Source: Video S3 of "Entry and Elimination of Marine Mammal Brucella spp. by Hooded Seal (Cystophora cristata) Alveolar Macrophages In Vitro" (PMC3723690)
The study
The authors collect cells from the lungs of euthanised hooded seals (Cystophora cristata) by bronchoalveolar lavage (BAL), culture the adherent cells, characterise them by morphology, surface markers and behaviour towards latex beads, and then use them to study infection with marine mammal Brucella strains.

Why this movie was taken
It is part of the characterisation of the cultured cells, before any infection; no bacteria are present. BAL cells were grown for 7 days in a dish at 37 °C, 5% CO2. After calibration of the microscope, the medium was replaced with medium containing 2 µm green fluorescent, carboxylate-modified latex beads (0.05% v/v). The cells carry no label; they are seen in phase contrast (grey), and green shows only the beads. Single panel, 40x objective, Nikon BioStation. 85 rounds over 6 h: every 3 min for the first 3 h, every 5 min for the next hour, every 10 min for the last 2 h. The clock is printed at lower left. Scale bar 10 µm.

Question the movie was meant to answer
How do the cultured BAL cells behave in the presence of the beads over 6 h, and what happens to beads that come into contact with them?

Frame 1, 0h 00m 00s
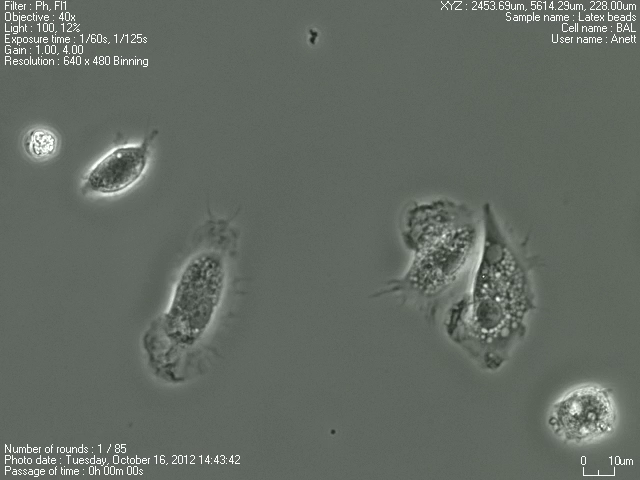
These are cells washed from hooded seal airspaces that stuck to the dish and have been kept for 7 days, a procedure that enriches for alveolar macrophages, the lung's resident scavengers. In macrophages generally, surface receptors bind a particle, actin drives membrane around it, and the sealed phagosome moves inward and fuses with lysosomes. Carboxylated 2 µm beads carry no pathogen signal and latex cannot be digested, so they test whether these cells can capture, engulf and retain a particle of roughly bacterial scale. Scavenger receptors probably mediate any binding, as they do for unopsonised latex in human alveolar-macrophage-like cells [PMC2527561].

At the start the cells are adherent but in differing states. The elongated cell and the neighbouring pair have thin, ruffled margins and fine processes, which suggests active actin at the edge, although one frame cannot show movement. The right-hand cell of the pair is packed with phase-bright vesicles around what is probably its round nucleus; these could be endocytic vacuoles or lipid droplets. The spindle-shaped cell is more compact and has a small dark granular cluster at one pole, perhaps material ingested earlier. The two rounded, refractile cells are weakly spread, detaching or perhaps dying. No bead is evident on, in or above any cell, so this is a bead-free baseline.

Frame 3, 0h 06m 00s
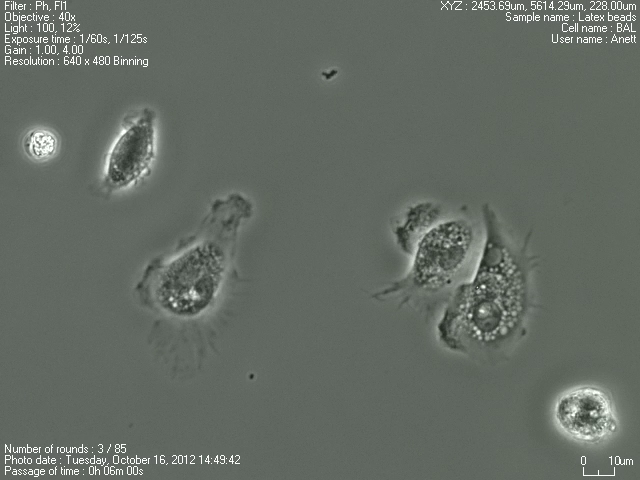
The spread cells are remodelling their edges within minutes, before any bead is visibly captured, so their actin machinery is active without contact with a fluorescent bead. This confirms that the ruffles seen at the start are dynamic. By 3 min the elongated cell has withdrawn the broad lamella at one end, and thin fibres remain where it had spread, probably retraction fibres at persisting adhesions. The opposite end draws out into a ruffled lobe while a new ruffle opens along the flank. Such turnover typically combines Arp2/3-driven actin assembly at protrusions with myosin contraction and adhesion release elsewhere.

The spindle cell swings its long axis and ruffles at its leading tip. In the pair, the left cell's granular body becomes oval and more distinct from its ruffled lobe, while its vesicle-rich neighbour retracts its lower tip. The small rounded cell is unchanged. The larger one has a smoother outline but stays unspread. This edge activity probably amounts to local exploration; directed migration is not established.

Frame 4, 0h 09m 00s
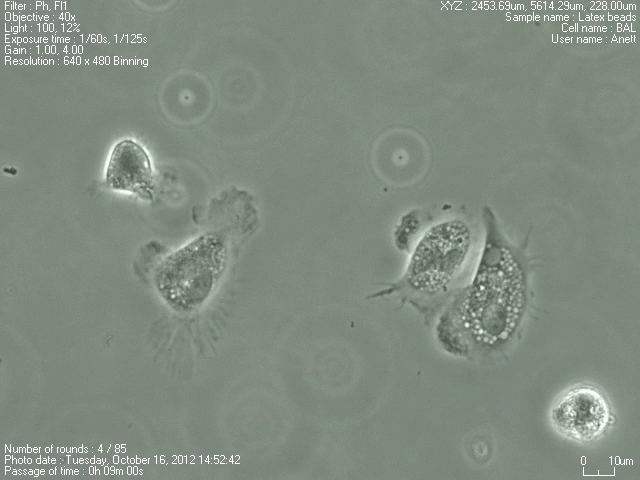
The beads have probably only now reached the cells. Defocused ring patterns and a faint bead-like haze appear across the field for the first time, as expected of particles suspended above the focal plane. The small rounded cell has gone, probably carried off by the medium change, which supports its having been weakly attached, whereas the larger rounded cell stays.

The spread cells hold on and keep remodelling. The elongated cell flattens its narrow ruffled lobe into a broad, thin fan, probably by branched actin assembly, while fibres still anchor its opposite side. The spindle cell withdraws its upper tip and becomes a compact dome, with ruffled membrane now concentrated at its lower margin, facing the elongated cell. Cortical contraction with a switch of protrusive side could explain this; fluid disturbance may contribute. The pair changes less, chiefly in its ruffles. No bead is clearly bound or engulfed yet.

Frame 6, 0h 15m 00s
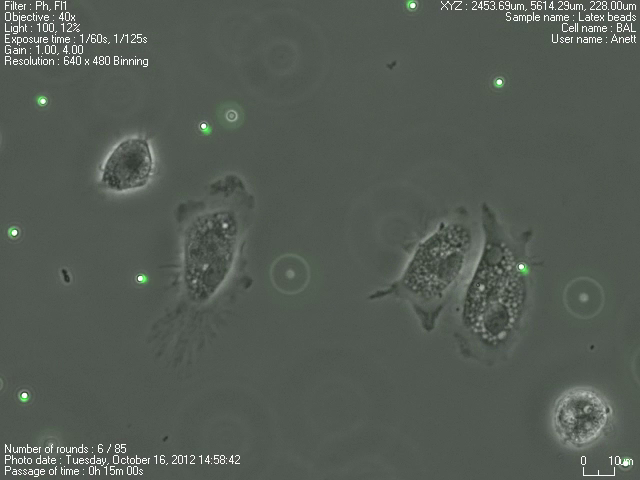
The beads are now settling into the cells' plane, so contact has become possible, but capture is not yet established. This supports reading the earlier defocused rings as suspended beads. At 12 min one bead lies over the left cell of the pair, out of focus, and by 15 min it is gone from there, so it probably passed above the cell or touched it only briefly. Another bead now sits at the outer margin of the vesicle-rich cell. Its fluorescence is offset from its phase image, as with some free beads, which suggests that it moved between exposures and is not firmly held.

The cells keep exploring. The spindle cell pushes a thick ruffled arm toward the elongated cell, then withdraws it within 3 min, probably because its adhesions failed to stabilise before myosin contraction pulled it back. The elongated cell narrows its body and shrinks its fan. The left cell of the pair loses its side lobe and extends a pointed process from its lower edge. None clearly turns toward a bead.

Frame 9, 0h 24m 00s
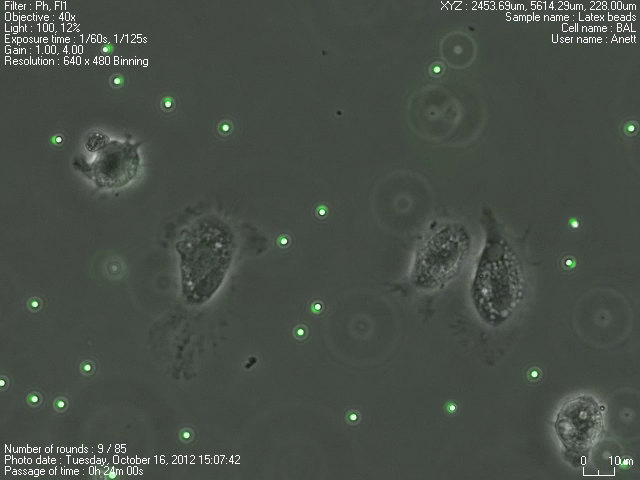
The adherent cells still show no lasting bead capture, but the spindle cell has met a different target. A small granular cell, about 7 µm across, appears nearby at 18 min and moves closer, probably by drifting. By 24 min it touches the spindle cell, which has put out a ruffled arm beside it. This could be the start of engulfment or simple contact; the small cell is still outside. Faint bead signal on the spindle cell's opposite flank may be an out-of-focus bead.

The elongated cell stretches into a long lobe by 21 min, then shortens and ruffles along its flank. Two beads overlie it at 21 min, but neither remains at 24 min. Engulfed beads should keep fluorescing, so brief contact or passage above is likelier. The vesicle-rich cell retracts its lower lamella, leaving fibres, and its marginal bead is not retained.

The large rounded cell grows a lobe, making my suggestion that it was dying less likely.

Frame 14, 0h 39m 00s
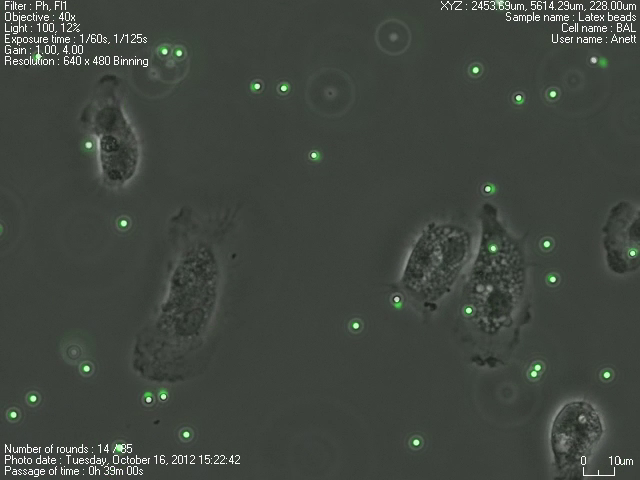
The first lasting bead capture is now likely, in the vesicle-rich cell. One bead sits over its upper body from 33 to 39 min, and another stays at its flank beside the neighbour from 36 min. Both keep their place, with fluorescence matching the phase image, unlike the offset, drifting free beads. Firm binding or early engulfment could explain this; these views cannot show whether membrane has sealed around them.

The spindle cell has probably engulfed the small granular cell. That cell is still held at the margin at 30 min; by 36 min a round, dark-rimmed body of similar size lies within the spindle cell's outline, without a halo of its own, and persists as the cell elongates. It is separate from the smaller dark cluster at the lower pole, which the spindle cell has carried since the start. This resembles macrophage clearance of dying cells, though the target's state is unknown and it could still lie on top.

The elongated cell expands its lower lamella, then its granular body advances into it, leaving fibres behind: probably actin-led protrusion followed by myosin-driven translocation. Beads near its new front remain outside.

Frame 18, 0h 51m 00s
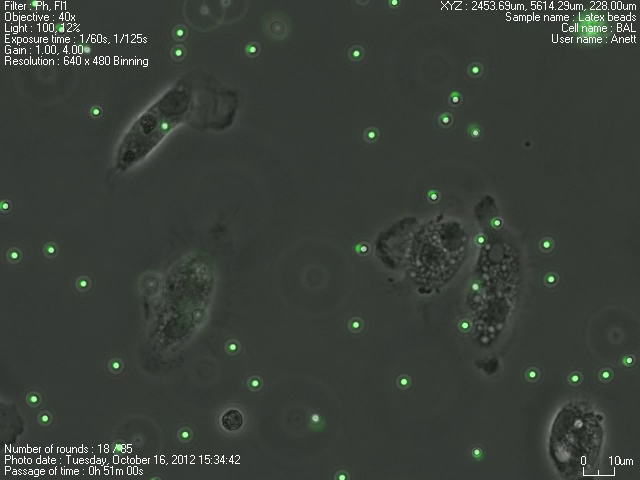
The vesicle-rich cell is now holding its two beads as it moves, which makes firm binding to that cell the best reading. Since 39 min each bead has shifted about 5 µm with the changing outline, while beads settled on the dish nearby stay put to within 1 µm. The first has passed from over the upper body to the margin facing the neighbour, so it is more likely riding on the surface than sealed inside.

The spindle cell also has a bead over its body from 42 min, which stays within its outline through 51 min while the cell narrows, swings its axis and spreads a broad ruffled lamella from one end. The bead slides from one side of the dark-rimmed inclusion to the other, toward the cell margin, so it too could be on the surface. The inclusion travels with the cell, which supports uptake of the small granular cell. A second bead touches the spindle cell's flank at 45 min but is gone by 48, so contact does not guarantee capture.

The left cell of the pair opens a side lamella. The elongated cell shortens, probably by contraction; the diffuse bead signal over it is probably defocused beads overhead.

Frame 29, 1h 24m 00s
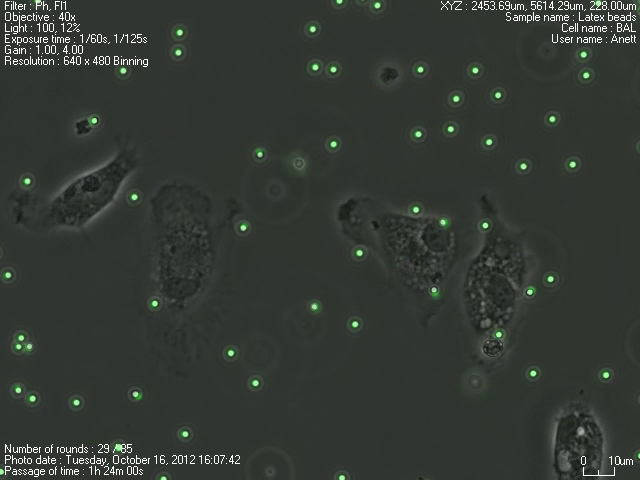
The vesicle-rich cell is still the only cell that has kept beads for long. Its first bead stays at the margin beside the upper process. The flank bead slides about 12 µm along the margin to the lower pole between 51 min and 1h 24m and remains there. Long-range sliding along the edge fits beads bound to moving surface membrane better than beads fixed inside. The spindle cell loses its bead by 57 min, so that one was probably only riding on the surface. A bead joins the rear margin of the elongated cell at 1h 21m.

The spindle cell's inclusion stays within it as the cell contracts, turns and re-elongates. The bright contents seen at 36 min have given way to a compact, dark, irregular body, which strengthens the case for an ingested small cell, perhaps being degraded. A similar small granular cell reaches the vesicle-rich cell by 63 min and remains at its margin, ending at its lower pole next to the bead: adhesion, without visible engulfment.

The elongated cell rounds into a broad disc, then polarises, with a lamella ahead, an oval nucleus toward the rear and fibres trailing behind. The spindle cell's arm nears or touches its edge around 66 min, then the spindle cell extends elsewhere and moves away; contact repulsion is possible, but one encounter cannot establish it.

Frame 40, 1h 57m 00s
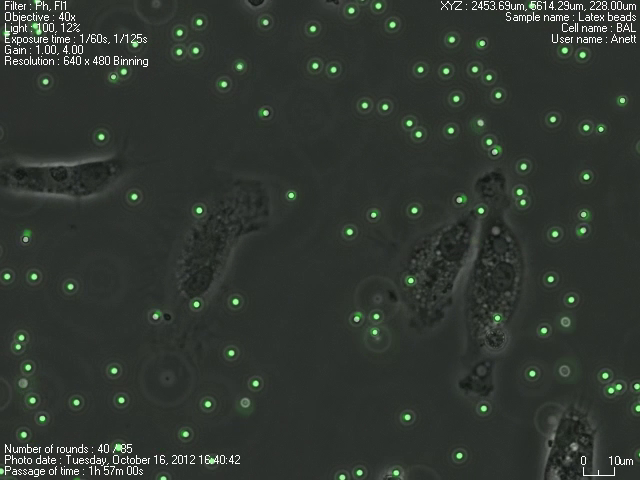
The elongated cell now holds beads at its margins, shown by beads travelling with it while settled beads stay put. The bead at its rear shifts steadily with the retracting edge, about 13 µm in 33 min, probably bound to membrane pulled in by myosin contraction. A second bead reaches its front margin at 1h 51m and shifts about 5 µm along it by 1h 57m. The vesicle-rich cell keeps both of its beads: the one beside the upper process moves about 5 µm as that process remodels.

The best candidate for uptake is at the vesicle-rich cell's lower pole. The cell extends a lamella past the small granular cell, which comes to lie within its outline, and from 1h 45m that cell and the adjacent bead shift together several µm inward. This fits engulfment and inward transport, though both could ride on top.

The left neighbour retracts its side lamella and aligns against the vesicle-rich cell. The spindle cell contracts, then re-elongates, its inclusion still visible.

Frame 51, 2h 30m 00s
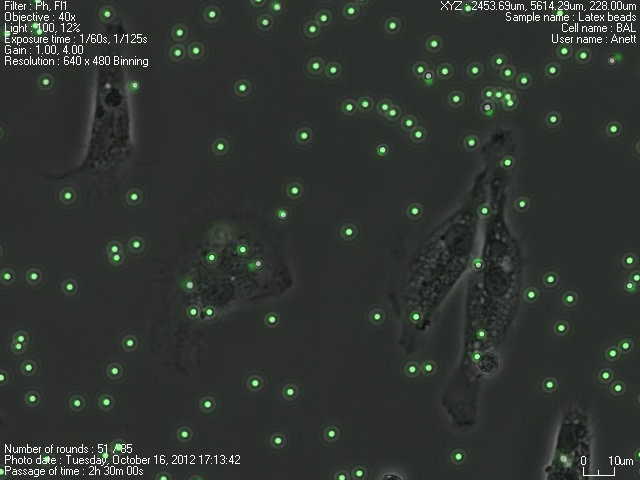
The elongated cell is now gathering beads, and some stay with it from frame to frame. It broadens, spreading a thin lamella to one side and leaving fibres on the other. Two beads keep their place at its rear edge from 2h 09m. The bead caught at its front margin travels about 14 µm along that margin as the lamella spreads, until 2h 15m, then turns inward; a second joins it over the front by about 2h 18m. Both then move steadily toward the nuclear region, by about 6 to 8 µm in 12 to 15 min. Rearward actin flow carrying bound beads, or inward phagosome transport, could explain this. Other beads over it are defocused or offset, so probably not held.

At the vesicle-rich cell's lower pole, the small granular cell now bulges at the margin and its companion bead has moved about 14 µm poleward, so my reading of engulfment and inward transport now looks too strong; surface attachment fits better. A second bead lies nearby by 2h 21m. The same cell lengthens at both ends, and phase-bright vesicles line up in its upper process, probably carried along microtubules.

The spindle cell contracts, turns about 90° and re-elongates, carrying its dark inclusion with it.

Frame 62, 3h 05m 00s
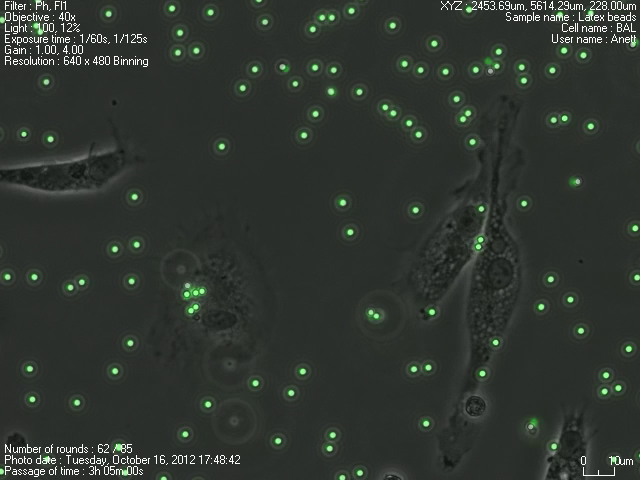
The elongated cell is now concentrating beads beside its nucleus, the strongest evidence yet that it has taken some up. The two beads over its front and the two at its rear draw together step by step while it flattens into a broad disc. One front bead moves nearly 20 µm, about 0.56 µm/min, and the other about 13 µm; by 3h 05m these four form a tight group, with two more beads among them that have only just arrived. In a mouse macrophage line, internalised 2 µm beads move inward at about 1.2 µm/min averaged over tens of minutes, with long pauses [PMC5719076], so dynein-driven phagosomes could plausibly move this slowly. Rearward actin flow could also gather surface-bound beads, so internalisation remains unproven.

The vesicle-rich cell lengthens at both ends. A bead on its upper process travels about 15 µm toward the cell body, into the cleft with its neighbour, where two others stay; these may be bound to either cell. The small granular cell instead moves about 15 µm outward with the extending lower pole, leaving its companion bead about 11 µm behind, which favours attachment over inward transport. The neighbour's tip retracts, bringing its bead along.

The spindle cell contracts, turns and re-elongates without visibly retaining a bead.

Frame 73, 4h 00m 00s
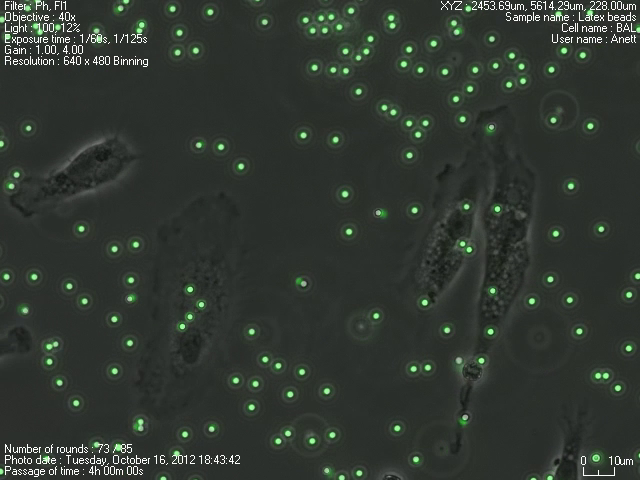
The elongated cell keeps the same core of four beads near its nucleus for 55 min while it spreads from a disc into a long, thin sheet. The two late arrivals at 3h 05m are no longer in the group by 3h 15m, so they were loosely attached or merely overhead. The four shuffle and spread out yet stay near the nucleus, as expected of phagosomes held near the microtubule-organising centre, although a sealed compartment is still not shown.

The vesicle-rich cell reverses its polarity: its upper process broadens, its nucleus advances into it by about 15 µm, and its lower lamella collapses to a thin tail, pulling the attached small cell about 11 µm inward. Actin-led protrusion with myosin-driven rear retraction would do this. What appears to be one bead travels about 20 µm down its upper process between 3h 15m and 3h 40m, then stays on the body.

As the cleft opens, all three beads in it go with the left neighbour, including the one the vesicle-rich cell first captured at 33 min. A bead that changes hands between cells must have been on the outside, unless one cell expelled it, so more than three hours of retention did not mean internalisation there. The lower-pole bead, by contrast, stays with the vesicle-rich cell.

The spindle cell repeatedly contracts and turns, still without a retained bead.

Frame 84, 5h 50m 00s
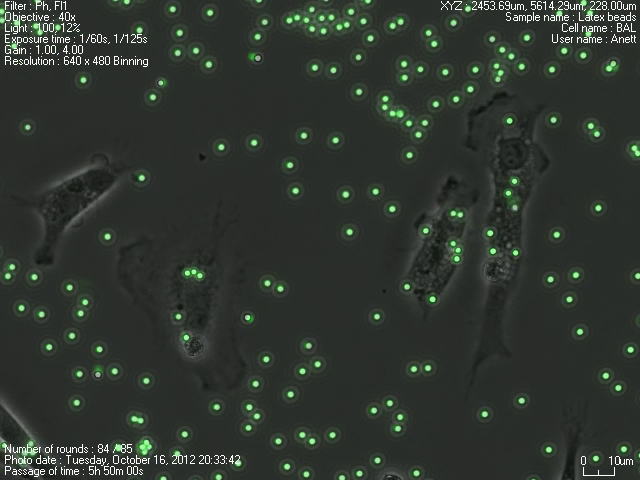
The pair is now accumulating beads and holding them through large shape changes, which strengthens the case for uptake. The left cell goes from about four beads to eight; it contracts into a compact body by 5h 10m and re-elongates by 5h 50m with most still on board, and at 5h 30m several arc around its nucleus. The vesicle-rich cell also gains beads among its vesicles as its nucleus advances toward the ruffled front. Phagosomes held by microtubule motors would explain this, but some beads may still be on the surface.

The vesicle-rich cell draws its small granular cell about 30 µm inward. By 5h 50m that cell has lost its bright halo and merges with the granular body, so engulfment, which I had disfavoured, is again plausible.

The elongated cell contacts another small granular cell around 5h 10m and carries it beside its granular body by 5h 30m, on top or inside. It keeps about five beads, though they regroup. The spindle cell nears it at 4h 20m, then turns away, still without a retained bead.

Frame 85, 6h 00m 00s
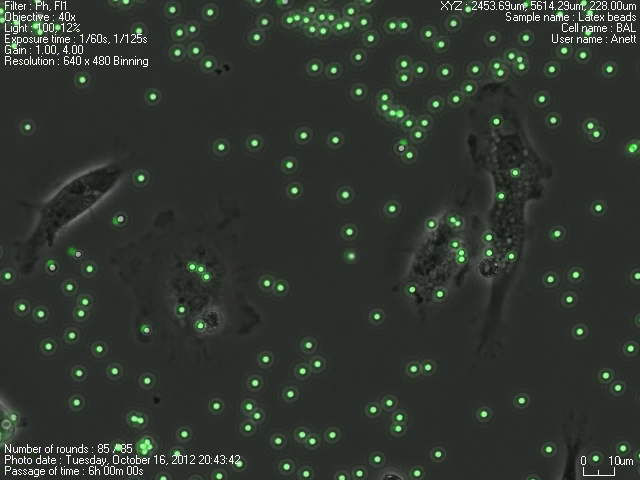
The cells end the movie still holding beads while they move, which is the behaviour expected of phagocytes. The left cell of the pair withdraws its upper protrusion and shortens, yet all eight beads stay aboard and shift with its body. The elongated cell pulls in its lower lamella, leaving fibres, and spreads sideways. Three clustered beads in its granular body, now roughly 10 µm from what is probably the nucleus, turn as a group, as they would if embedded in, or tightly tethered to, the moving cytoplasm. A bead newly at its margin is offset from its fluorescence, so it is not firmly held.

The small granular cell on the elongated cell moves about 10 µm inward but keeps a halo, so it may still ride on top. The vesicle-rich cell's small cell now bulges sharply from its flank, so my renewed case for engulfment there is weakened.

The spindle cell still contains its dark inclusion, now more than five hours after it was taken in, but holds no bead, so capture differs between cells. Six hours show motility, binding and retention; internalisation is likely but unproven without a surface-versus-inside test.

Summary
The cultured lung cells behave like macrophages: actin-driven lamellae probe the surroundings, the rear retracts, and captured particles are carried with the cell. Edges remodelled by 0h 06m, before beads were evident. Beads reached the field around 0h 09m and settled over the following hours, so particle exposure rose with time. Most early contacts were brief, but the vesicle-rich cell caught two beads at 0h 33m and 0h 36m and carried both for more than two hours. One slid to its lower pole and stayed with it to at least 5h 00m; the other ended on the left neighbour when the cleft between them opened by 4h 00m. From 1h 21m the elongated cell caught beads at its margins, then drew them toward its nucleus, forming a group of four by 3h 05m that it kept while it changed shape. The vesicle-rich cell reversed its polarity by 4h 00m. Both members of the pair gained beads later, and the left cell went from four to eight through contraction and re-elongation. The spindle cell stayed motile without lasting bead retention. The large rounded cell, which I first thought might be dying, had spread by 1h 24m.

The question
The movie answers this partly. It shows clearly that the cells survive six hours with beads, keep moving, and that three of the four most closely followed cells accumulate beads. Many beads are touched and lost; others bind and travel many µm with the cell, while nearly all beads settled on the dish move less than 1 µm. Inward gathering is clearest from 2h 15m to 3h 05m, and retention through shape change from 3h 05m to 6h 00m. Together these make phagocytosis likely. Retention alone is not proof: the bead that passed from the vesicle-rich cell to its neighbour had probably been on the surface for over three hours. The frames do not resolve a phagocytic cup closing or show that beads lie inside, and surface beads can also be carried by actin flow. Without a bead-free control, the movie cannot show whether beads alter motility.

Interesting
1. The spindle cell retained no beads, yet took in what was probably a small granular cell (0h 24m to 0h 36m). The inclusion then turned compact and dark and was still there at 6h 00m; a smaller dark cluster was present from the start. The cell may differ in receptors or maturation, or simply have met fewer beads. I am confident of the difference, not its cause. Scoring uptake per contact, then staining receptors, would test this.

2. Small granular cells stuck to the vesicle-rich and elongated cells for long periods, with no clear engulfment. This could be clearance of dying cells stalled at binding. Attachment is fairly certain; the targets' state is unknown. Annexin V, a pH-sensitive dye on the targets and confocal sections would help.

3. One bead moved toward the elongated cell's nucleus at about 0.56 µm/min over 35 min. That is about half the 1.2 µm/min reported for internalised 2 µm beads in a mouse macrophage line [PMC5719076], where long pauses are common, so dynein-driven phagosome transport is plausible, with moderate confidence. Quenching or antibody-labelling outside beads, LAMP1 staining, and nocodazole or dynein inhibition versus actin inhibition after uptake would separate transport from surface flow.

